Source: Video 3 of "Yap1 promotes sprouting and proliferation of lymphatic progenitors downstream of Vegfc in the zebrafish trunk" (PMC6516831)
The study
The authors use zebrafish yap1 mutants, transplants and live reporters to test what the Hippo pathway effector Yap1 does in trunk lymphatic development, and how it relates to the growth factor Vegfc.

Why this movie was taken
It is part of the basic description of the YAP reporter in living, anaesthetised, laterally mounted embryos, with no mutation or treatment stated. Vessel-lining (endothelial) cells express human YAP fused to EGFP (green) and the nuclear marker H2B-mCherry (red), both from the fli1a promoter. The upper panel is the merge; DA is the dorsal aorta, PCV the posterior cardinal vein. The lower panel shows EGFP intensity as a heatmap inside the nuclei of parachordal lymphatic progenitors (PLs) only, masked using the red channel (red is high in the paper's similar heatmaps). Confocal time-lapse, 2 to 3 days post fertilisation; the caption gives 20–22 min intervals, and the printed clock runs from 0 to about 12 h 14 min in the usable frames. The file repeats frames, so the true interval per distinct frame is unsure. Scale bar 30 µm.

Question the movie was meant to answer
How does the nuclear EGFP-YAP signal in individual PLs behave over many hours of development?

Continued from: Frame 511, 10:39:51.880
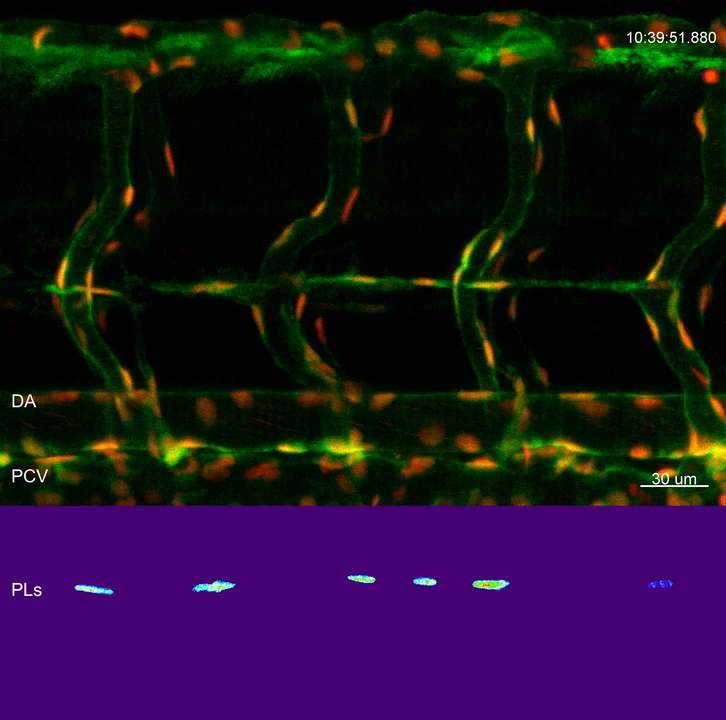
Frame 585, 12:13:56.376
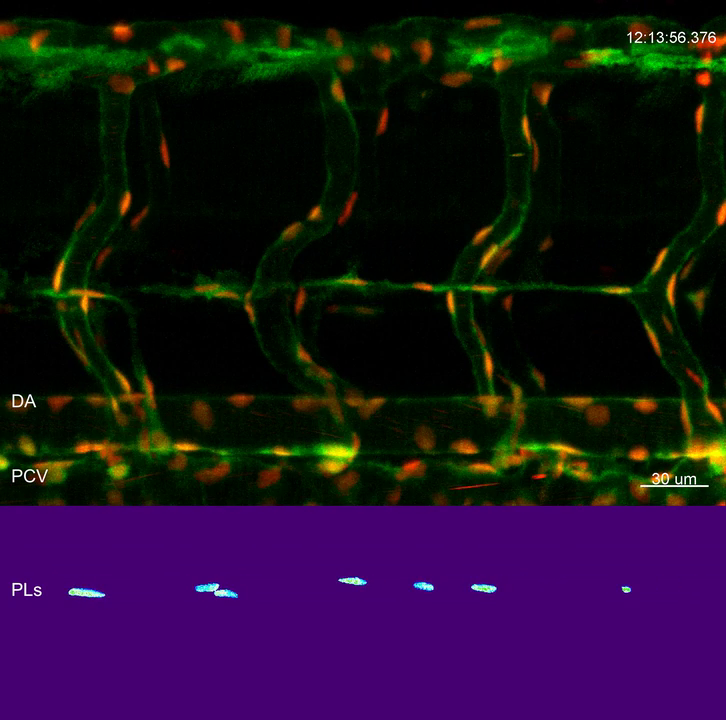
The PLs mostly settle at intermediate nuclear YAP levels, without a field-wide rise or fall over this interval. The middle sisters stay overlapped until 11:17, part to about 11 µm by 11:36, then ease back to 8 µm. The PL at the third vessel loses its strong peak as its masked nucleus shortens, supporting overlap as a contributor. The stalk PL barely moves and keeps its raised signal.

The older leader's nucleus is back on the near side of the far vessel by 10:58, and EGFP-YAP and H2B recover together, so the earlier drop was probably depth or masking, not export. Both then vary again. In the last 19 minutes its nucleus retreats about 10 µm off the far vessel, and the mask catches only one end.

The stretched endothelial cell on the third vessel did divide, despite my doubt: two nuclei appear by 10:58 and separate from about 13 to 32 µm. Behind the far vessel, another cell fills with EGFP-YAP, perhaps entering mitosis. Levels are lower than in the first hours, but H2B in the same nuclei has dimmed too, so this is not clear evidence of YAP leaving nuclei.

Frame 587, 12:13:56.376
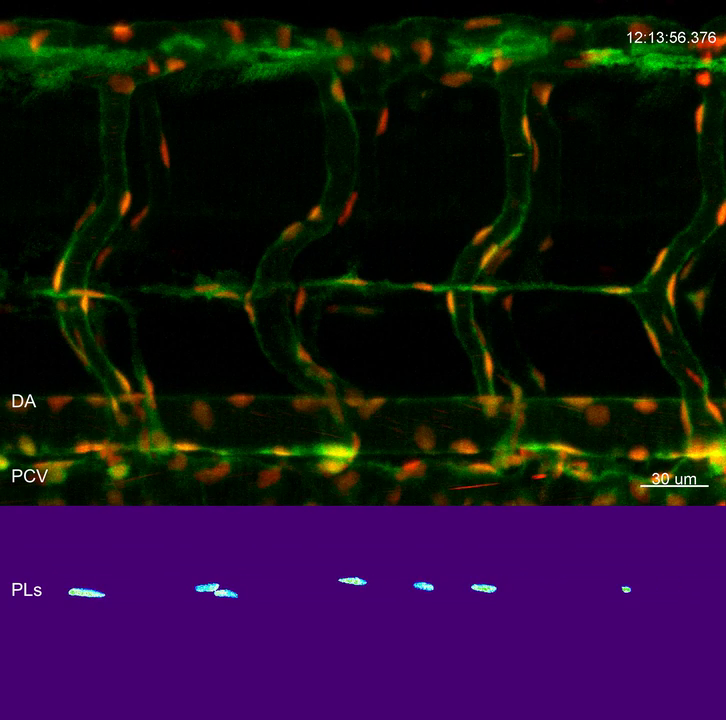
The system shows no new behaviour here, because the clock has not advanced and every nucleus, process and heatmap value is the same. This is a repeat of the last time point, so the stillness does not mean that the PLs have stopped migrating or that their nuclear YAP has stabilised.

The conclusion therefore rests on the preceding 12 hours. Individual PLs raise and lower their nuclear EGFP-YAP separately, with no consistent link to movement. The shared trend is a late dimming, mostly after about 6:35, but H2B in the same nuclei dims similarly and vessel nuclei lose both signals, so bleaching or depth probably explains most of it. The largest peaks mostly accompany mitotic rounding or overlapping nuclei. The smaller changes outside division may reflect shifting Hippo activity, but fli1a-driven expression, nuclear shape and depth could also contribute. The older leader's last value comes from only one end of its nucleus, so it should not be read as that cell's final YAP level.

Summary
PLs migrate along the horizontal myoseptum and multiply there, and one climbs a stalk from the PCV to join them. From other work, Vegfc–Flt4 signalling drives departure from the PCV (PMC8205915), and falling Hippo kinase activity lets Yap1 enter nuclei and act with TEAD factors (PMC6033906).

At 0:00 the PLs already differ in nuclear EGFP-YAP. Until about 3:08 they crawl along thin processes, and two converge at the third vessel before drawing apart. At 3:26 the farthest PL and probably the first-vessel PL enter mitosis; the farthest pair disperses by 5:00, while the first-vessel daughters stay in contact. A sprout cell over the DA probably divides at 5:19–5:38. The middle PL and its neighbour round up at 6:54 and divide by 7:13–7:31. Sisters then disperse or make reversible contacts.

The stalk PL climbs in steps. Between 6:16 and 6:54 its nucleus stretches from about 10 to 21 µm, and by 7:13 the rear springs up to the stalk top. It lies along the myoseptum by 9:05. Its nuclear signal falls from early on, is lowest near 6:54, then rises.

By 12:13 most PLs are intermediate or low. EGFP-YAP and H2B-mCherry have both dimmed in PLs and in vessel nuclei, so this is probably mostly bleaching or depth.

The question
Nuclear EGFP-YAP is dynamic and differs between individual PLs: it rises and falls over tens of minutes to hours, without field-wide synchrony or a consistent link to movement. The movie answers the question partly. Differences between neighbours are clear at 0:00, 2:49 and 4:23. The stalk PL gives the clearest slow change: its EGFP-YAP relative to H2B roughly halves by 6:54 and returns to about its starting value by 10:40, so bleaching alone cannot explain it. The largest peaks (3:26, 6:54) accompany mitotic rounding, and others accompany overlapping nuclei (9:05). The leader's abrupt drop at 9:24 is shared by H2B and is not good evidence of export.

Without a nuclear-to-cytoplasmic ratio, the movie cannot separate import from fli1a-driven expression, and nuclear shape and depth still affect single values. Crowding also makes some late identities uncertain. It does not show what the fluctuations do or whether Vegfc causes them.

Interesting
1. The stalk PL's nuclear YAP was lowest when its nucleus was most stretched, and rose as it left the stalk. The fall began before the climb, so migration itself did not start it. Stretch induces nuclear YAP in cultured cells (PMC5868995), so low YAP here may instead reflect local signals, neighbour contact or stiffness, with relief at the myoseptum. Confidence is low to moderate: it is one cell, and its nucleus also reoriented. Test by measuring nuclear-to-cytoplasmic ratios and a TEAD reporter in many PLs arriving at the myoseptum, with and without Vegfc–Flt4 inhibition.

2. PLs entered mitosis in pairs, probably two at 3:26 and two at 6:54, with vessel cells dividing nearby, and sister pairs then behaved differently. Shared growth signals and local contacts could set this. The farthest, middle and neighbouring PL divisions are fairly certain, the first-vessel one probable, but the coordination may be chance. Test with a cell-cycle reporter, many tracked pairs and laser ablation of one neighbour.

3. Mitosis may reset YAP as well as mix its pools. In other live-imaged cells, nuclear YAP leaves and re-enters around mitosis (PMC7486942, PMC8767199). Here the daughters of one PL differed for over an hour, then evened out. Confidence is low, because images about 19 minutes apart barely sample mitosis and nuclear shape differed. Test by imaging every minute or two through division, with endogenously tagged Yap1 and a YAP-target reporter.

